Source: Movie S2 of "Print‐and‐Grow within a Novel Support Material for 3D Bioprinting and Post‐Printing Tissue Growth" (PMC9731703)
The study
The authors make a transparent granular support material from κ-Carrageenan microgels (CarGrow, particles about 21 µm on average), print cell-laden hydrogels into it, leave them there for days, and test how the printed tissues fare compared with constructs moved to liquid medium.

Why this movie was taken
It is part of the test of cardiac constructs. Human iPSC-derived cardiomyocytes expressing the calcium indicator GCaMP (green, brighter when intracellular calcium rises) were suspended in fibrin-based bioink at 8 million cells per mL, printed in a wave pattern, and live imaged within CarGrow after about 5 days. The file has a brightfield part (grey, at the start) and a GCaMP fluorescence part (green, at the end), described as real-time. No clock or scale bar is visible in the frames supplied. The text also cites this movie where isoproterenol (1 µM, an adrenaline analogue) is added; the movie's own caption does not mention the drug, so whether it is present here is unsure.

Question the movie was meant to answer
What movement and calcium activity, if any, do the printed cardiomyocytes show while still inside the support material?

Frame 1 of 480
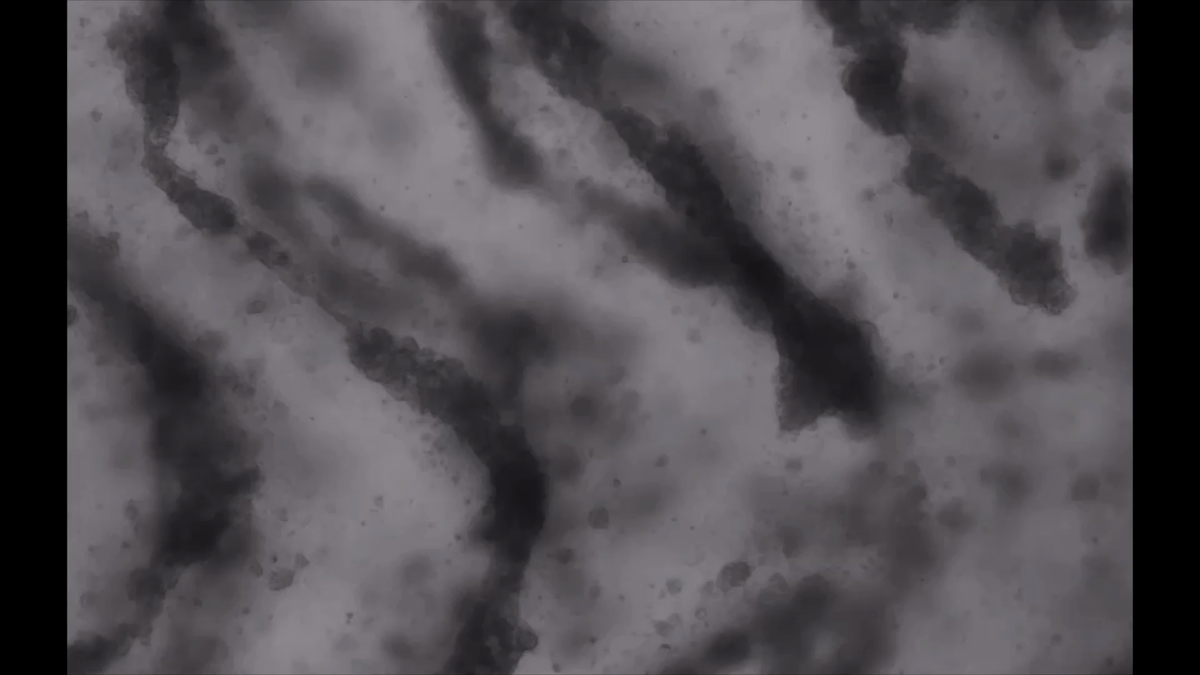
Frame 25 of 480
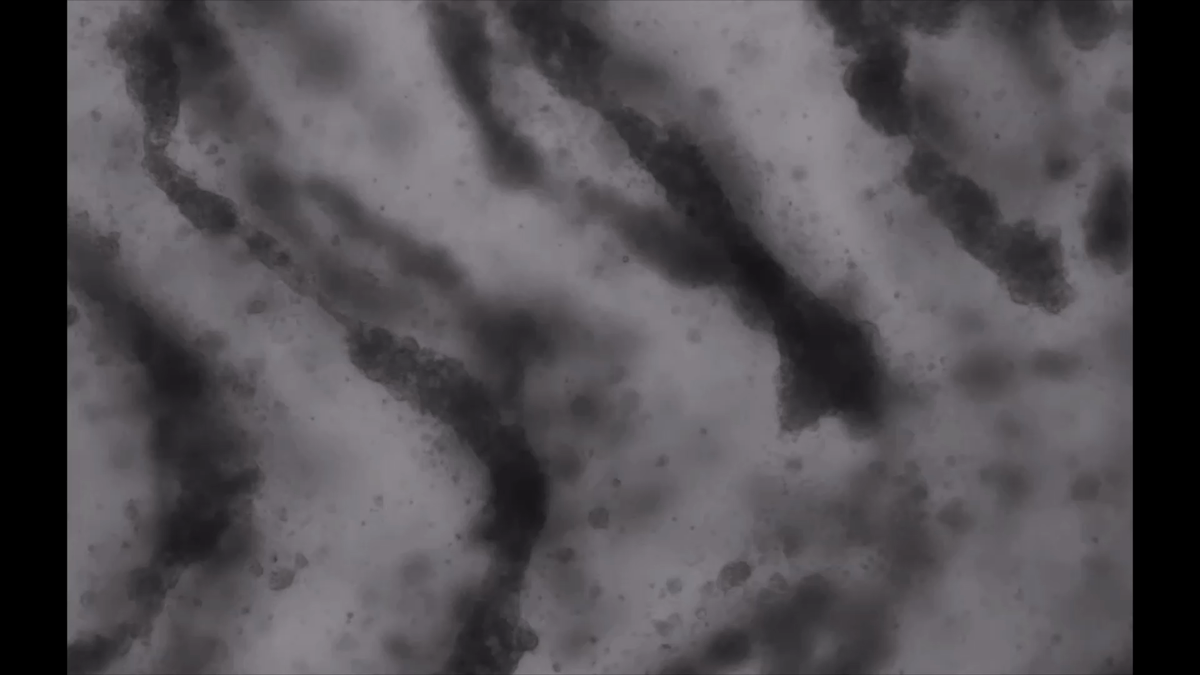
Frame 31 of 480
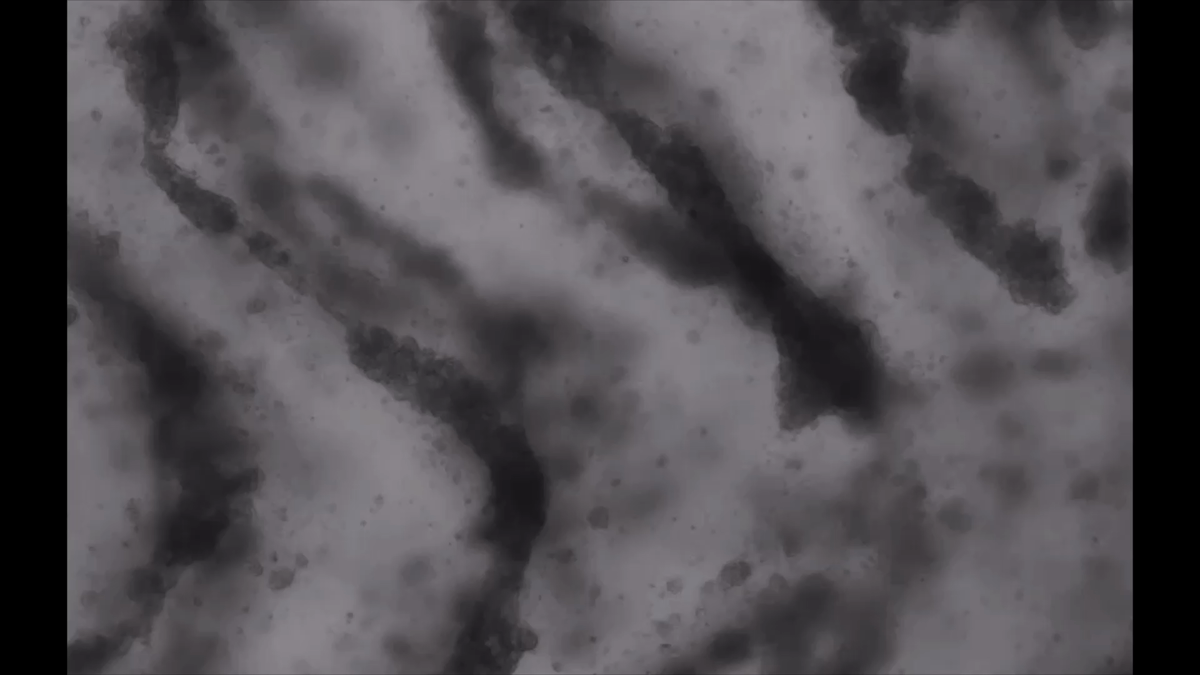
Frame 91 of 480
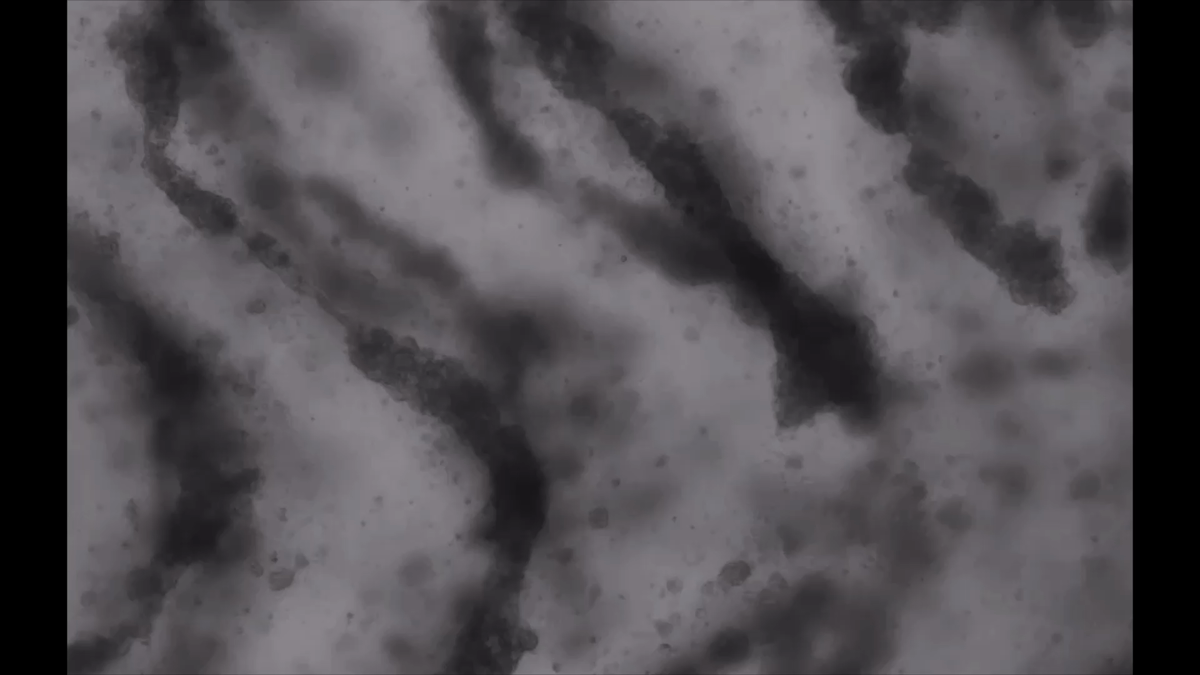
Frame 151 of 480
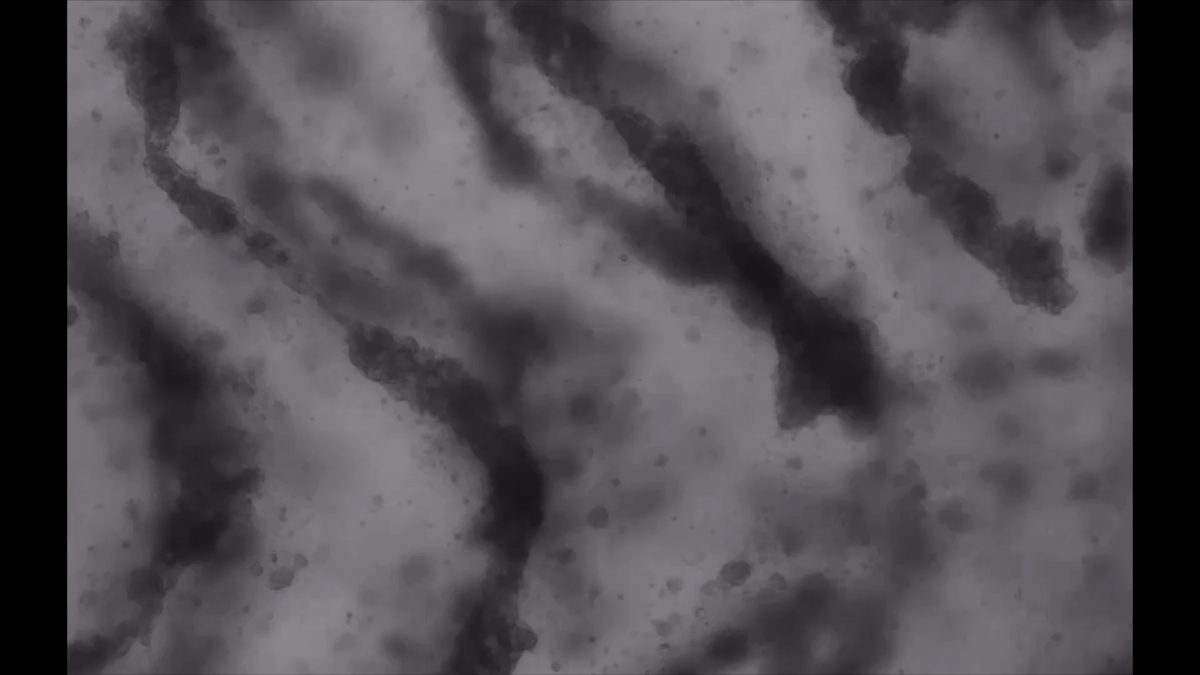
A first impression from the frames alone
The strands speed up by different factors, so a change of playback speed alone may not explain the faster firing. By the notes' timings, the thick strand goes from about 54 to about 39 frames per beat (factor about 1.4). The free-ended strand goes from about 84 to 54 (about 1.55). The curved strand goes from two uneven intervals (about 87 and 57) to about 40. A different recording or playback speed would scale every strand equally, so the mismatch favours at least some real change in rate. Isoproterenol, warming, light or time could each raise rates unequally, because pacemakers differ in sensitivity. The brightfield part holds only three or four beats per strand and images refresh every six frames, so the gap between 1.4 and 1.55 is only modestly larger than timing error.

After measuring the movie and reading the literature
Heart-cell strands quicken unequally between two clips
In one movie of printed heart-cell strands, two neighbouring strands both beat faster in the fluorescent clip than in the brightfield clip, but by different amounts (about 1.4 and 1.6 times), so playback speed alone probably cannot explain it; the evidence is one pair of strands and the cause is untested.

What cannot be tested comes first. The file holds no acquisition times, no repeat brightfield recording and no drug, vehicle or light-only control, so the cause is open. The other movie shows no beating strands.

The printed cardiomyocytes form strands that beat at different rates in one field, seen as motion in brightfield and calcium in GCaMP. Could the faster second half be only faster playback? Each half has 40 distinct images held six frames each, and brightfield has a compression reset every fifth image, so I timed beats from edge displacement and cross-checked between resets.

The first reader's timings hold. The thick strand goes from 8.9 to 6.45 images per beat (factor 1.38); the free-ended strand goes from 13.9 to 8.9 (1.56). The curved strand goes from about 14.5 and 9.3 to near-even beats of about 6.6. An edge blob gives 1.59, but its motion is barely above noise, so the firm evidence is 1 of 1 pair.

Counted in thick-strand beats, a free-ended cycle lasts 1.52 and 1.59 in brightfield (2 of 2) and 1.35-1.40 in GCaMP (4 of 4). A shared speed change would leave this count alone. A separate whole-trace fit puts the free-ended brightfield period at 13.75-14.0 in 3 of 3 regions, and fits the 12.3 images that a common factor predicts poorly. Motion inside the GCaMP clip has the calcium period, so readout is not the reason.

Against this: with the pair's own jitter, a common factor gives the mismatch with p 0.0005 (0.019 with larger timing error), and with the published 3% p 0.004-0.03. At 6% jitter it is 0.09, at 15% 0.27, and if the free-ended strand were as irregular as the curved one, 0.58. The curved strand's short interval also matches the thick factor. So playback alone, with steady strands, is unlikely, but a common factor near 1.4 plus ordinary irregularity is not excluded, and it is not shown that the thick strand truly sped up.

The text cites Movie S2 at the isoproterenol step, but the caption says 'spontaneously beating'. Fig 5D's average drug effect is about 1.9-fold. Free-ended GCaMP intervals shorten slightly, 8.98 to 8.77; thick ones do not.

The source figures and passages examined (Figs 1, 5, S8, graphic) give averages and single traces. Rate differences and environmental sensitivity of hiPSC aggregates are known (PMC6403385). What is left is a modest single instance.

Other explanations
1. One common playback factor, nothing else changing. For: all timed strands quicken; thick (1.38) and the curved strand's short interval (about 1.4) share a factor. Against: free-ended 1.56, changed cycle count, p 0.0005-0.03 at 1-3% jitter, uneven curved intervals. About 10-15%. Common factor plus real beat jitter stays open, about 40%. Twitch decay, 1.83 +/- 0.29 against 1.54 +/- 0.31 images, cannot decide.

2. Isoproterenol in the GCaMP half. For: the text cites Movie S2 at the isoproterenol step. Against: its caption says 'spontaneously beating', no drug; Fig 5D's mean rise is about 1.9-fold (read off the bars) against 1.4-1.6 here, though unknown playback makes that comparison weak. About 25%, untested.

3. Excitation light or warming. For: falling background suggests bleaching under strong light; free-ended GCaMP intervals shorten slightly, 8.98 to 8.77. Against: thick intervals are flat (slope 0.004 image per beat). Similar slight shortening occurs in brightfield thick beats (9.18 to 8.74). About 20%, untested.

4. Motion against calcium readout: rejected.

5. Compression or repeated-frame artefact: rejected for thick tip and free-ended strand; not excluded for blob and weak curved/neck beats.

6. Missed beat in the curved strand's long gap: unlikely, images 16-22 mostly quiet, but image 15 is a reset, and the neck trace rises there. It does not affect the thick/free-ended pair.

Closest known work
Nearest opened: PMC6403385. hiPSC-CM aggregates vary considerably from one another and their beat-to-beat variation is called extremely sensitive to temperature, pressure, oxygen and ions. Same: separate units with own, shifting rates. Differs: electrode recordings of plated aggregates. Left as new: only the instance, one pair of neighbouring printed strands in a support bath whose relative rate differs between two clips.

PMC6773847 (opened): 19 hiPSC clusters, 0.78-1.92 Hz, mean within-recording CV 0.030. Same: different cluster rates. Differs: no repeated field. Its CV supports the low-jitter null, but it is a mean, and the curved strand here is far more irregular.

PMC8178324 (opened): hES clusters with mean intervals 0.75-3.9 s; clusters synchronise on contact. Differs: spheroids.

PMC9731703 (source, passages read): average isoproterenol response.

Other searches (unequal drug response, light/warming, printed tissue foci) gave nothing closer by title and opening; those papers were not opened.

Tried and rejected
- Raw frame differences for brightfield beats: dominated by a reset every 30 frames.
- 'bg' region as still control: moves with the free-ended strand.
- Twitch decay as internal clock: errors too large.
- Blob as a second slow strand: period fit agrees (13.75-14) but no motion is visible and jumps are unexplained; demoted to weak support.
- Upper thick region and neck: period fit at or below the shuffled level.
- Earlier statement that GCaMP intervals show no progressive change: wrong for the free-ended strand, corrected.
- Earlier statement that no uneven time base could alter the cycle count: too strong, since phases are interpolated between thick beats.
- Absolute BPM: no frame rate. Left mass in brightfield: too weak. Movie S1: no beating cells.

